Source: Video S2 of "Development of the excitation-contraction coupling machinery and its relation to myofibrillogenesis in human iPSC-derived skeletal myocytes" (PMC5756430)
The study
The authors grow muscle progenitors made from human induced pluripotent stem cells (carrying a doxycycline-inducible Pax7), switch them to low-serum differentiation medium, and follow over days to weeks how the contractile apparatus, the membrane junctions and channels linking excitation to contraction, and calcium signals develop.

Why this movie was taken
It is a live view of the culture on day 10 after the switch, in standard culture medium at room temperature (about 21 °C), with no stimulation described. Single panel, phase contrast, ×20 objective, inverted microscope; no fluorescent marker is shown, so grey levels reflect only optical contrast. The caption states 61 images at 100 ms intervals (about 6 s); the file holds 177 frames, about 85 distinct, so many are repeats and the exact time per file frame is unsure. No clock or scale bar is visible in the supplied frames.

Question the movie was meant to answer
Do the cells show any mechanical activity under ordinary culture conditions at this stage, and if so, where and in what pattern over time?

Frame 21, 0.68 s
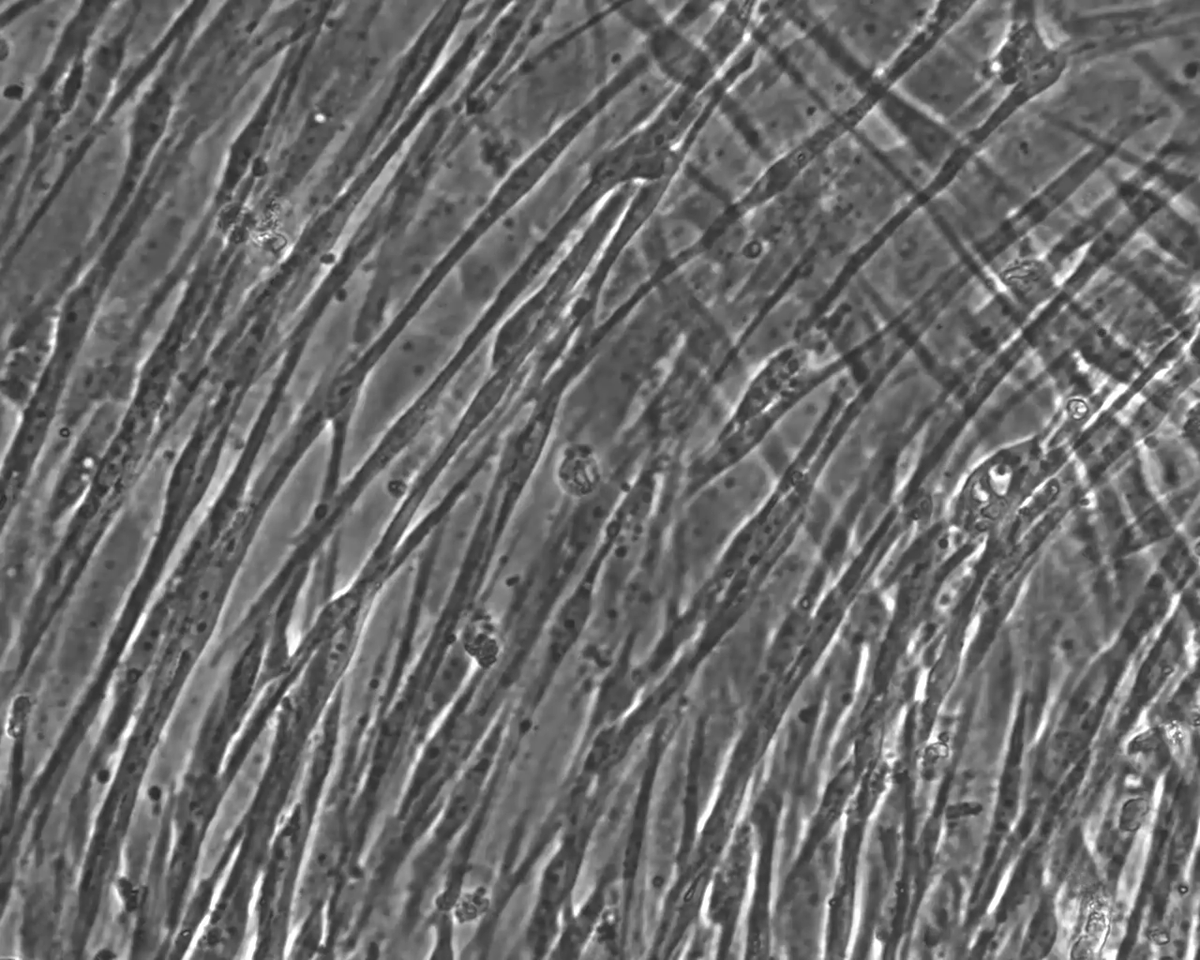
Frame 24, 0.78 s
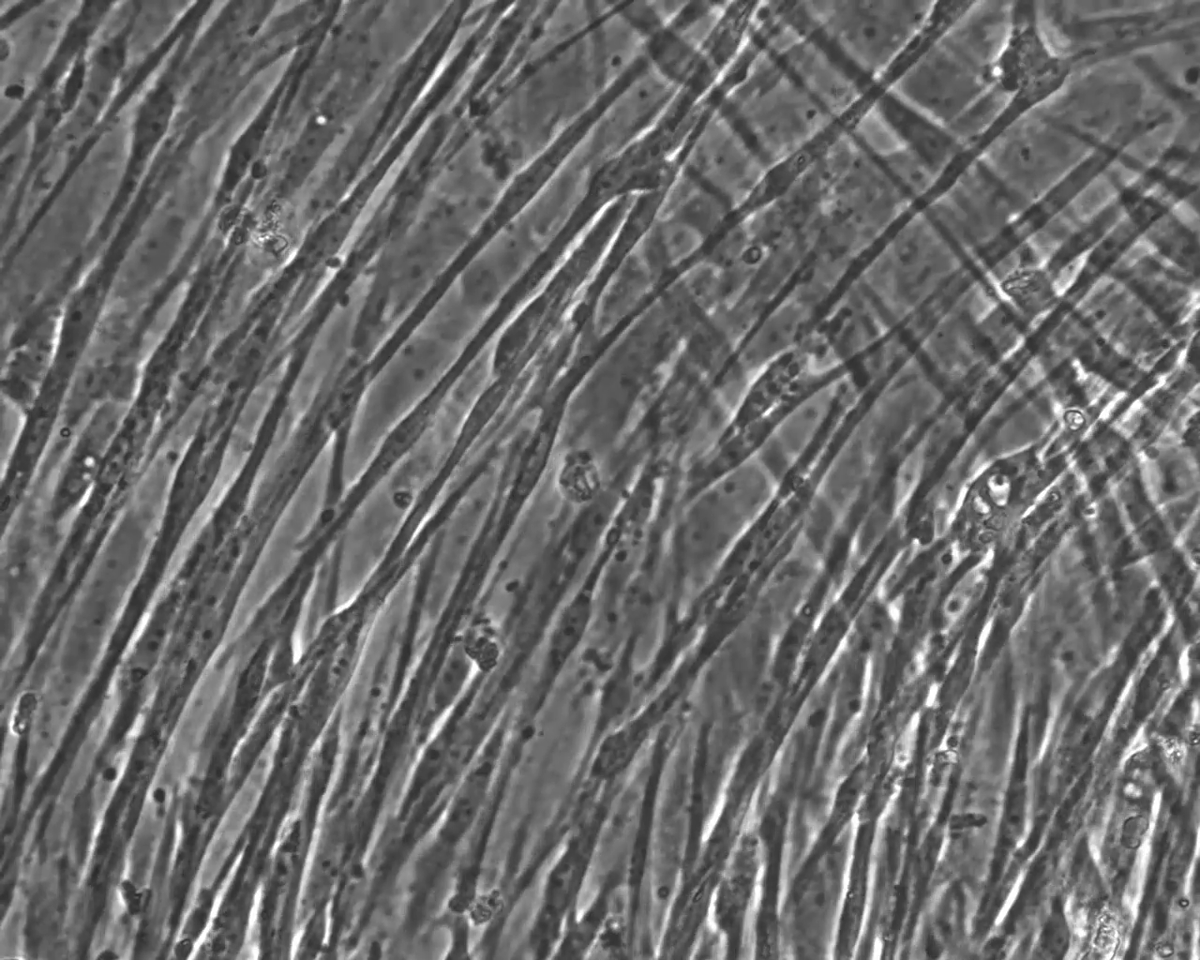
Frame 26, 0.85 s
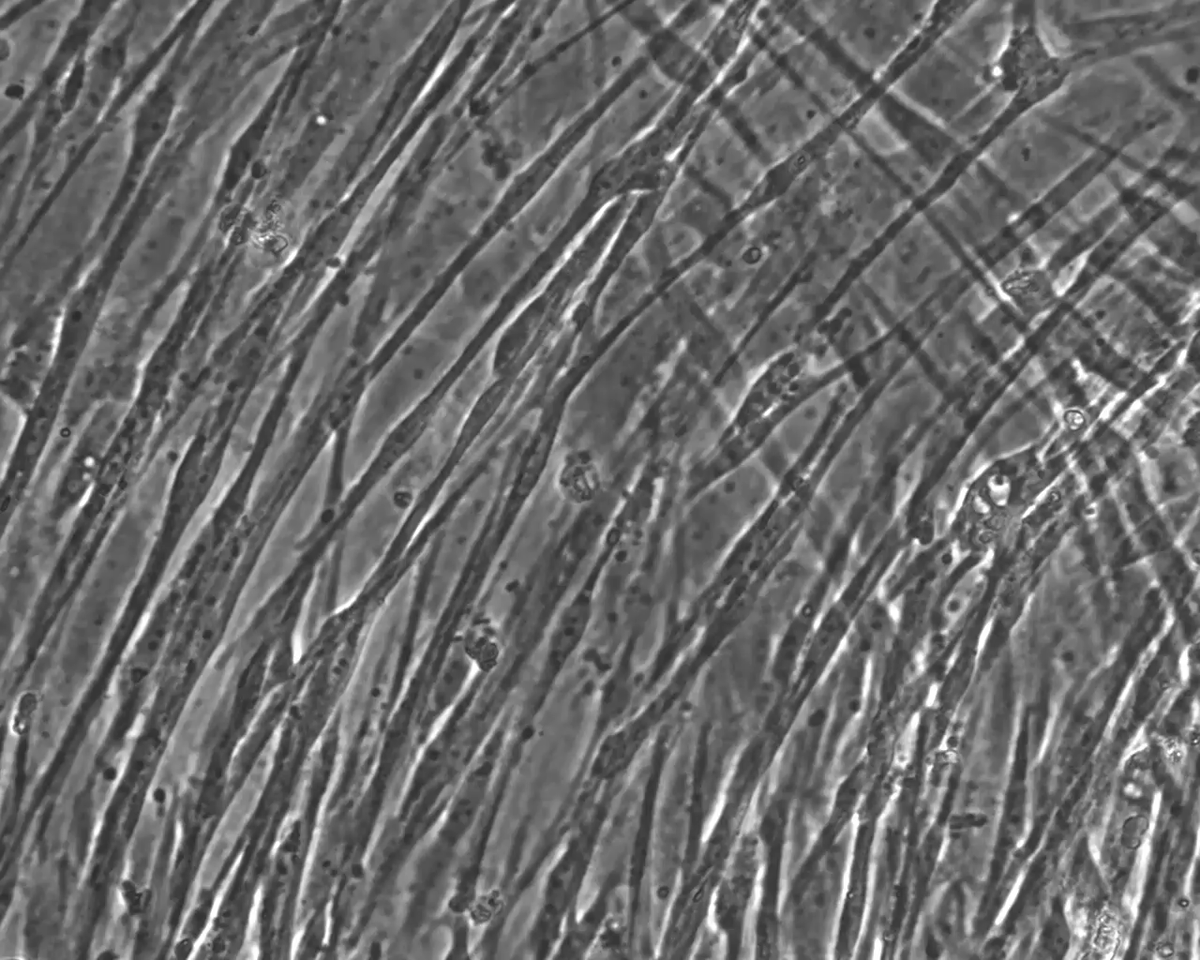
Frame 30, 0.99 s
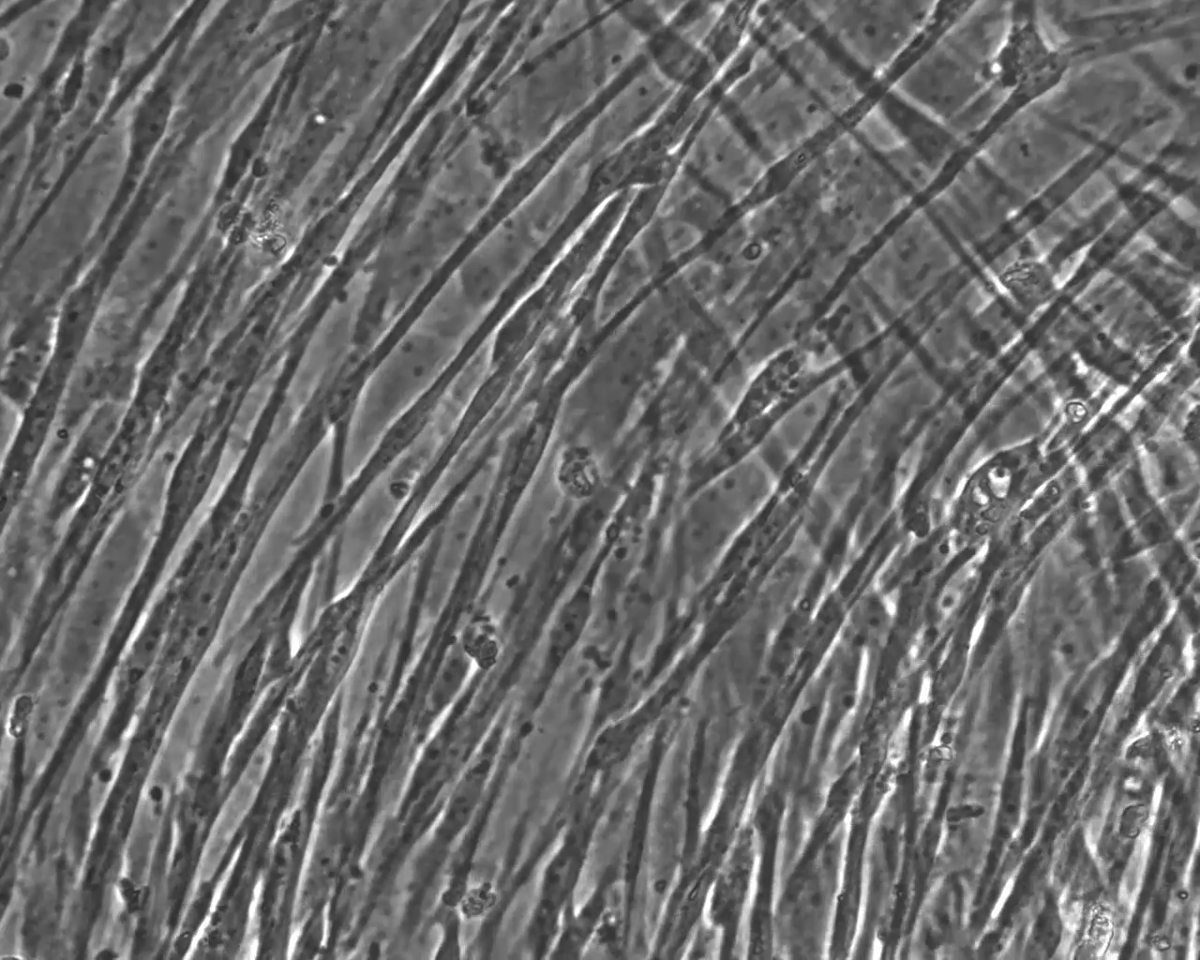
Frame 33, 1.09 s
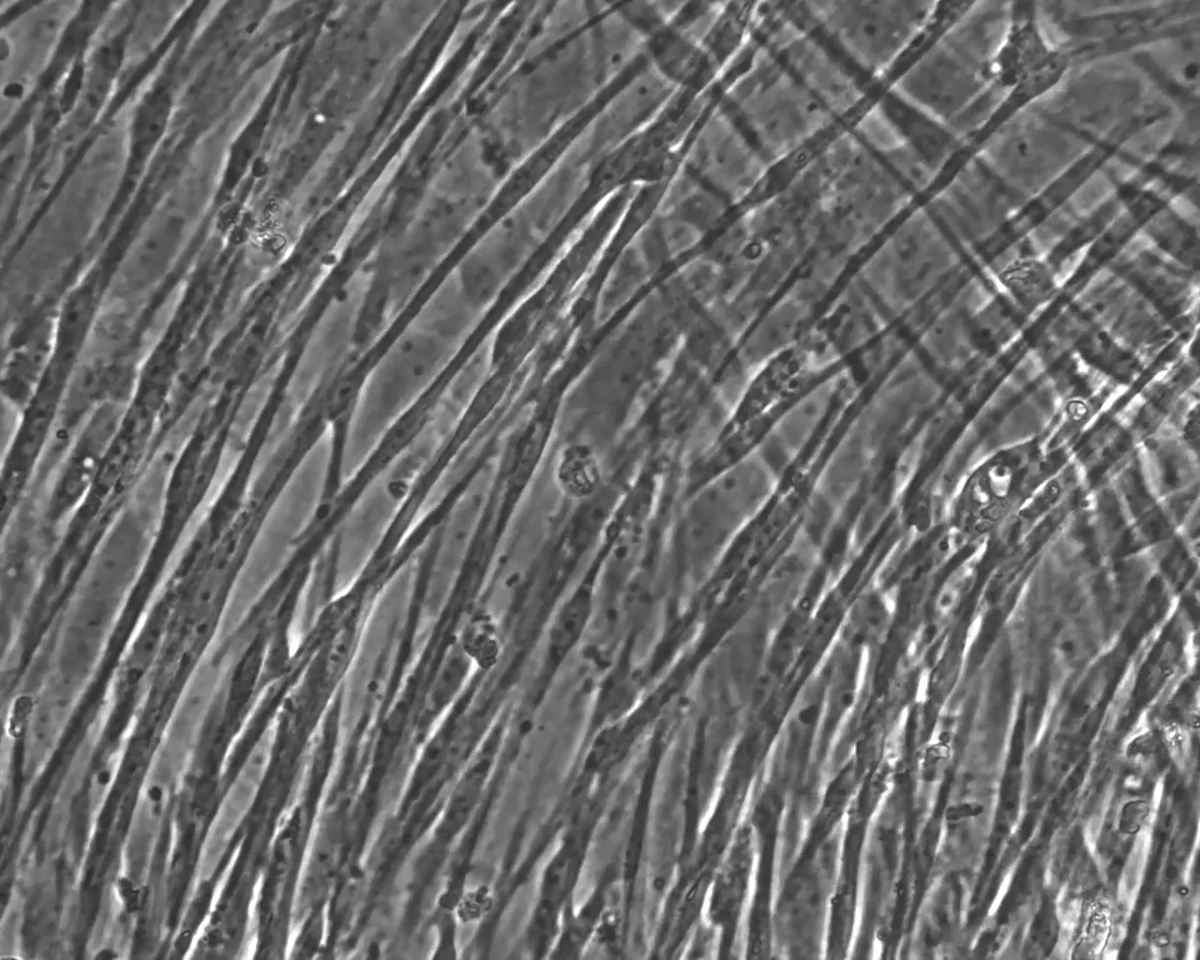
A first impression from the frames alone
One stereotyped twitch sampled at three phases, which makes the rhythm look less regular than it is. By the notes' measurements, the dense cells have completed most of their pull at the first moving image of twitch 1, about two-thirds in twitch 3 and none in twitch 2. The part left at the first recoil image follows the opposite order: smallest in twitch 1, about a third in twitch 3, and about a third to two-fifths in twitch 2. This is what a single repeated waveform would give if the camera caught it late, intermediate and early. Inference: the true onset was earliest relative to its first moving image in twitch 1 and latest in twitch 2, so the first interval is longer than the nominal 2.25 s and the second shorter than 2.55 s. The intervals may be closer to equal, favouring a pacemaker-like process. Interleaving the three events could also give a waveform finer than the 100 ms sampling.

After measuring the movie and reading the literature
Camera timing explains why repeated muscle twitches differ
Three spontaneous twitches of young human muscle cells look different mainly because the camera caught nearly the same movement at different moments; correcting for this brings the gaps between twitches only slightly closer (about 2.2 and 2.5 seconds), so it does not show a regular pacemaker.

Two limits come first. The caption lists 61 images and the file holds 59. My check for lost images recognised only 10 of 30 that I deleted on purpose, so evenly spaced images are an assumption. And three twitches give only two intervals, which cannot test a pacemaker.

Ten days into differentiation, these human muscle cells twitch together three times in about six seconds. The first reader proposed that the twitch is the same each time but the camera catches it at different moments. The pixels agree in 3 of 3 twitches. In the dense cells the first moving image has reached 82% of the reference pull in twitch 1, 73% in twitch 3 and 3% in twitch 2; in the first recoil image the order reverses, with 27%, 34% and 45% left. These orders hold in 94% and 91% of 120 dense patches; the second recoil image shows its order only weakly (63%).

A single waveform with free onset times reduces the misfit in dense cells from 0.137 to 0.010, whereas size differences alone leave 0.130. A twitch left out of the fit is predicted with one shift in 6 of 6 runs, with errors of 0.018-0.033 against 0.16-0.32 without a shift. These errors are small but not down to noise, and gains still help, so the twitches probably differ modestly in size as well.

The step to a more regular rhythm is weak. In dense cells the intervals become about 22.15-22.4 and 24.8-24.9 images against nominal 22 and 25, so their difference shrinks from 0.30 to 0.23-0.28 s. In this file the first must be under 23 images and the second over 24. Only lost images inside the first interval could nearly equalise them; this is not excluded.

The offsets also show that, in all three twitches, the left side is nearer its peak than the right in the first moving image (Spearman with a left-right axis -0.91, -0.65 and -0.47). Against a simple delayed copy, the left also keeps more displacement during recoil. The lag of roughly 15 ms is model-dependent, and whether coupling, mechanics or separate triggers cause it is untested.

The source paper only states that spontaneous contractions appear between days 7 and 10. The other movie is potassium-driven and slowly sampled and cannot serve as a repeat. The nearest paper opened reports electrical propagation in contracting rat myotubes (PMC5095645). The result is sound but ordinary: undersampling of a repeated movement.

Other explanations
1. Different twitch size, same phase. For: gains improve the shifted fit in 6 of 6 traces. Against: gains alone leave dense rms 0.130. Likelihood alone 0.02; as an addition to phase about 0.6.

2. T2 alone has a different recruitment order (left first). For: only T2 caught the right side still at rest. Against: the left is also nearer its peak than the right in T3 (Spearman with the axis -0.65, block-bootstrap 95% -0.73 to -0.57) and T1 (-0.47, -0.57 to -0.34); the peak-stage control is flat (-0.02). Likelihood 0.05.

3. Camera readout or codec artefact. Against: the gradient is not along rows (Spearman -0.09) and displacements are several pixels. For: file re-timed and compressed. A column-wise readout was not tested beyond the tilt of the axis. Likelihood 0.03.

4. Lost images make the intervals unequal. For: two losses inside the first gap would give about 24.2-24.4, close to 24.8-24.9. Against: no clear doubled step between twitches in the intact series apart from fast recoil and noise, but the test is weak (10 of 30 deletions detected); a large raw-pixel step just before T1 (image 7) would lie outside the interval. Not excluded; likelihood about 0.15.

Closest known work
Nearest opened: PMC5095645 (passages). Rat myotubes on electrode arrays contract spontaneously, with near-synchronous potentials propagating at an estimated 150-200 cm/s. Same: coordinated spontaneous activity with spatial delays. Differs: electrical, rat, no displacement waveform rebuilt from phases. Left as new: only the phase reading of these three twitches, and a possible fixed left-to-right order.
PMC5756430 (source, opened): same movie; contractions stated only.
PMC5760720 (passages): Pax7-induced human myotubes contract spontaneously in 2D; twitch kinetics from stimulated 3D bundles.
PMC7712960 (passages): iPSC myotubes; contraction by video brightness under stimulation.
PMC9189389 (passages): spontaneous contraction at day 14; no intervals in passages read.
PMC3984432 (not opened): image correlation of beating iPSC cardiomyocytes, a related method.
The authors' previous report (their reference 12) was not found in the search and was not read.

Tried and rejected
Amplitude-only explanation: rejected. Equal intervals: excluded by counting only if spacing is even and no image is lost. Row-wise rolling shutter: rejected. Missing-image test from drift: positive control failed in most cases (10 of 30), so it is withdrawn as evidence. Sharpness did not fall in moving images, but no blur control was run, so exposure blur is untested. Recoil does not show the left leading: the left keeps more displacement in all three (Spearman -0.25 to -0.29), so the left waveform is longer and is not a simple delayed copy. Checks failed or gave no output and were redone.

